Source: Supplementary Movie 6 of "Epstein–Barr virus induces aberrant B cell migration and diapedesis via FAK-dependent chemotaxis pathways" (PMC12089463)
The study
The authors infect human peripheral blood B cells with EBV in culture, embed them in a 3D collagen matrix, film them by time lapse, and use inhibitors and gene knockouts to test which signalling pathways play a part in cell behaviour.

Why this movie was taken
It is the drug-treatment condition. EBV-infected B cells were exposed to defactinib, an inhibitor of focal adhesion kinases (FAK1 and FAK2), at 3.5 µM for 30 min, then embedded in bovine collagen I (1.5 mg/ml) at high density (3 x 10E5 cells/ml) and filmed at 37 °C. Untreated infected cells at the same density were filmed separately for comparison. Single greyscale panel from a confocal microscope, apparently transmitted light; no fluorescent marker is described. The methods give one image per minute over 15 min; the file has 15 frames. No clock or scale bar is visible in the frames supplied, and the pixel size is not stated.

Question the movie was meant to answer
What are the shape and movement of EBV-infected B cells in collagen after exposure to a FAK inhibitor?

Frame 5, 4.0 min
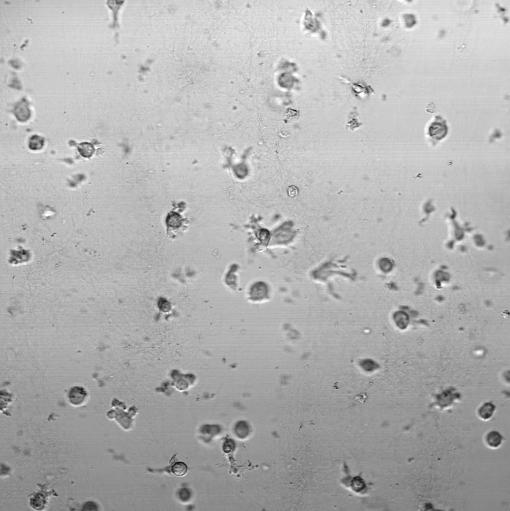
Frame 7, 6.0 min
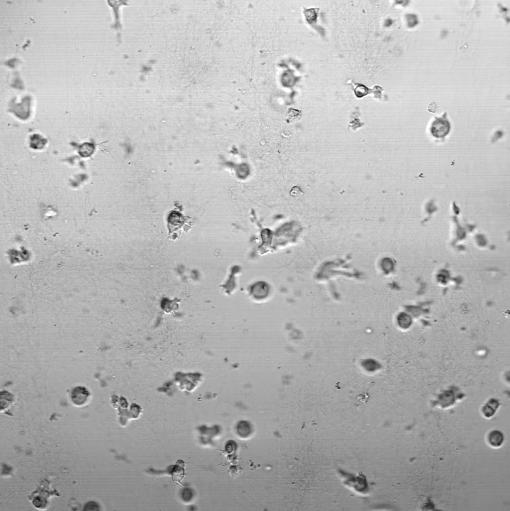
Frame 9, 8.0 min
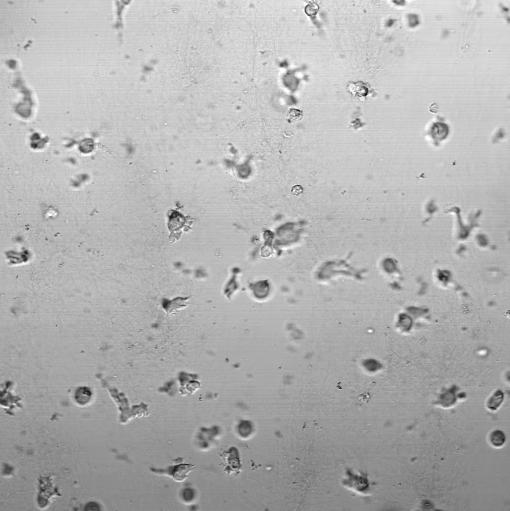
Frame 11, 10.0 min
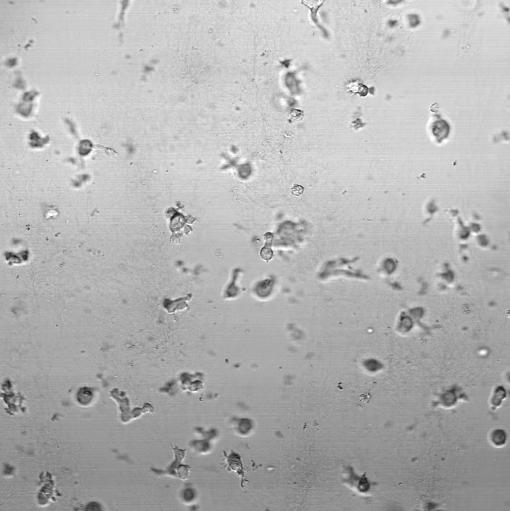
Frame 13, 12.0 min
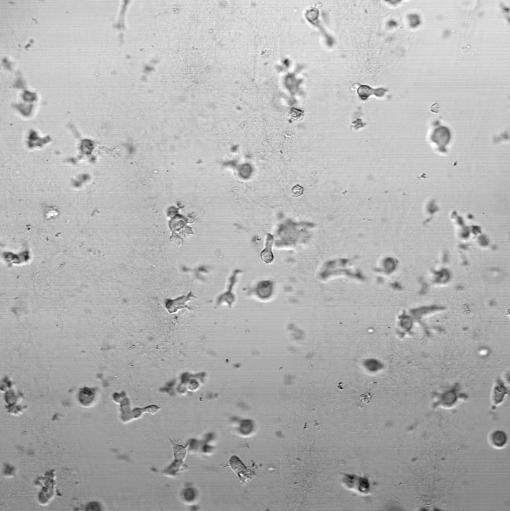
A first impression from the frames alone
One cell swaps its main protrusion back and forth between opposite ends, almost like an oscillator. Seen: the cell extends to one side at about 3 min and forms a necked lobe on the other side at 5-7 min. It has a granular lobe back on the first side at 8-11 min and a smooth necked bud on the second at 11-12 min. It is nearly round at 13 min and has new lobes by 14 min, while the body stays beside the same fragment. Known: confined or weakly adherent cells can oscillate when the contractile cortex breaks first at one pole and then at the other, pumping cytoplasm between them. Inference: protrusion and contraction may work normally while the step that stabilises one front is missing, so activity is wasted as pole swapping. The two lobe textures (granular versus smooth) may be different protrusion types, or one may lie out of focus. The notes describe single events but not the repeated alternation.

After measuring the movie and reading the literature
One stationary B cell alternates opposite lobes
In 1 of 6 drug-treated, virus-infected B cells measured, the larger lobe moved repeatedly between two ends (four changes of side in 14 minutes) while the cell stayed put, but this is only about two cycles and no test here ties it to the drug.

A B cell infected with Epstein-Barr virus and treated with a FAK inhibitor stays in place in collagen while the larger of its two lobes moves from one end to the other. I asked whether this is real, whether it is an oscillator, and whether the drug explains it. The last two cannot be settled: there are about two cycles in one cell, and almost no matched untreated stationary cells.

The alternation is real. The field slides about 16 px, mainly in the first minutes; with that removed the core scatters by under 2 px SD. Left outgrowth dominates at 3 and 9 min, right at 5-7 and 12 min, left again at 14 min. It is a balance, not a clean swap: a thin left process remains at 5-7 min and both lobes are out at 10-11 min. The two textures go with opposite contrast, so defocus may contribute; that is inference.

How unusual is it? With the axis chosen by rule, this cell has four side changes; five other treated cells have 0-2, and five comparison cells 0-1. So it is 1 of 6 treated cells, not a trait of the treated population. Opposition between the two sides is common to most cells measured and proves nothing. Against smooth random noise the spectral peak is ordinary (p 0.16). The three-minute anticorrelation is strong, but after allowing for choosing the lag and the cell it is p about 0.02-0.055. An earlier automatic count gave this cell only two swaps and showed no excess in treated cells; it was too contaminated by halos and neighbours to use either way.

The drug link is untested. Only two untreated infected cells could be measured; others leave the plane or number four in the low-density movie. No like case appeared in about 18 control cells viewed, a weak absence.

The most economical reading is a cell that keeps protruding without one lasting front, on a two-ended track in the gel. The paper states that FAK2 inhibition removes polarity and mobility and plots fewer motile cells; I found no alternating protrusions in the passages, Figs. 1-3 or Supplementary Figs. 4-6. Lymphoma B-cell lines without the drug have been described as oscillating around the same spot (PMC9763939), and T cells in collagen as showing rapid directional oscillations (PMC2276041). What remains new is one short two-ended sequence in one cell.

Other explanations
1. True pole-to-pole contractile oscillator (about 15%). For: 4 side changes, autocorrelation -0.67 at 3 min and +0.41 at 6 min, the most regular of 11 cells measured; necked right lobe. Against: about two cycles; spectral p 0.16; lobes coexist; the left process at 3-7 min is thin, unlike a filled bleb; no marker.
2. Ordinary probing of gel pores in two directions, with no loss of front needed (about 10% as sole cause; overlaps the best explanation). For: fixed axis and necks. Against: collagen not visible, so untested.
3. Tilt or focus artefact as the whole cause (about 4%). For: opposite contrast of the two ends and early drift. Against: lobes lengthen, neck and vanish while the nearby fragment hardly changes after 3 min.
4. Two overlapping cells (about 1%). Against: single nearly round body at 13 min.
First reader's FAK-specific front failure: untested; not given a probability of its own beyond the novel case (0.06).

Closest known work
Nearest: PMC9763939 (opened by passages): confined MAVER-1 and MINO B-lymphoma lines rarely polarise and show 'highly dynamic protrusive activity, causing them to oscillate around the same spot'. Same: human B-lineage cells, protruding without net movement. Differs: no EBV, no FAK inhibitor, confinement chamber. Left as new: only the two-ended, four-change sequence in one treated cell.
PMC2276041 (opened by passages): T cells in 3D collagen, 'rapid directional oscillations', FAK at the leading edge, uropod holding fibres. Same gel setting; cells migrate.
PMC4328143 (opened by passages): contractility fluctuations and stochastic polarisation in zebrafish progenitors; no alternation in the passages.
PMC12089463 (source): loss of polarity on FAK inhibition; no alternation.
PMC8595366 (abstract only): weakly polarised neutrophil-like cells can be re-oriented, strong rears resist.
Cortical shape oscillation in rounded cells is general knowledge; four searches did not return such a paper, so it is a lead only.

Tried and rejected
Drift as the cause: rejected by local registration. Clean one-at-a-time swapping: rejected. Left/right anticorrelation as evidence for an oscillator: rejected, common in the other cells too. Automatic centroid swap count: 2 or more swaps in 4 of 12 dynamic treated tracks, 5 of 11 in Movie 1, 3 of 15 in Movie 2, 2 of 8 in Movie 4, i.e. no excess in treated cells; but inspection showed many control counts were defocus, passers-by, touching cells or halos, so I use it neither way. It returned no tracks in Movie 5, and a second attempt there segmented halos and lost a cell: unusable, though one cell (196,145) changes lobed shape and axis by eye. The a check comparison used 10 hand-picked cells, some with debris or out-of-focus neighbours in the mask, so its zero counts are a weak control. Movies 3 and 7 not opened.

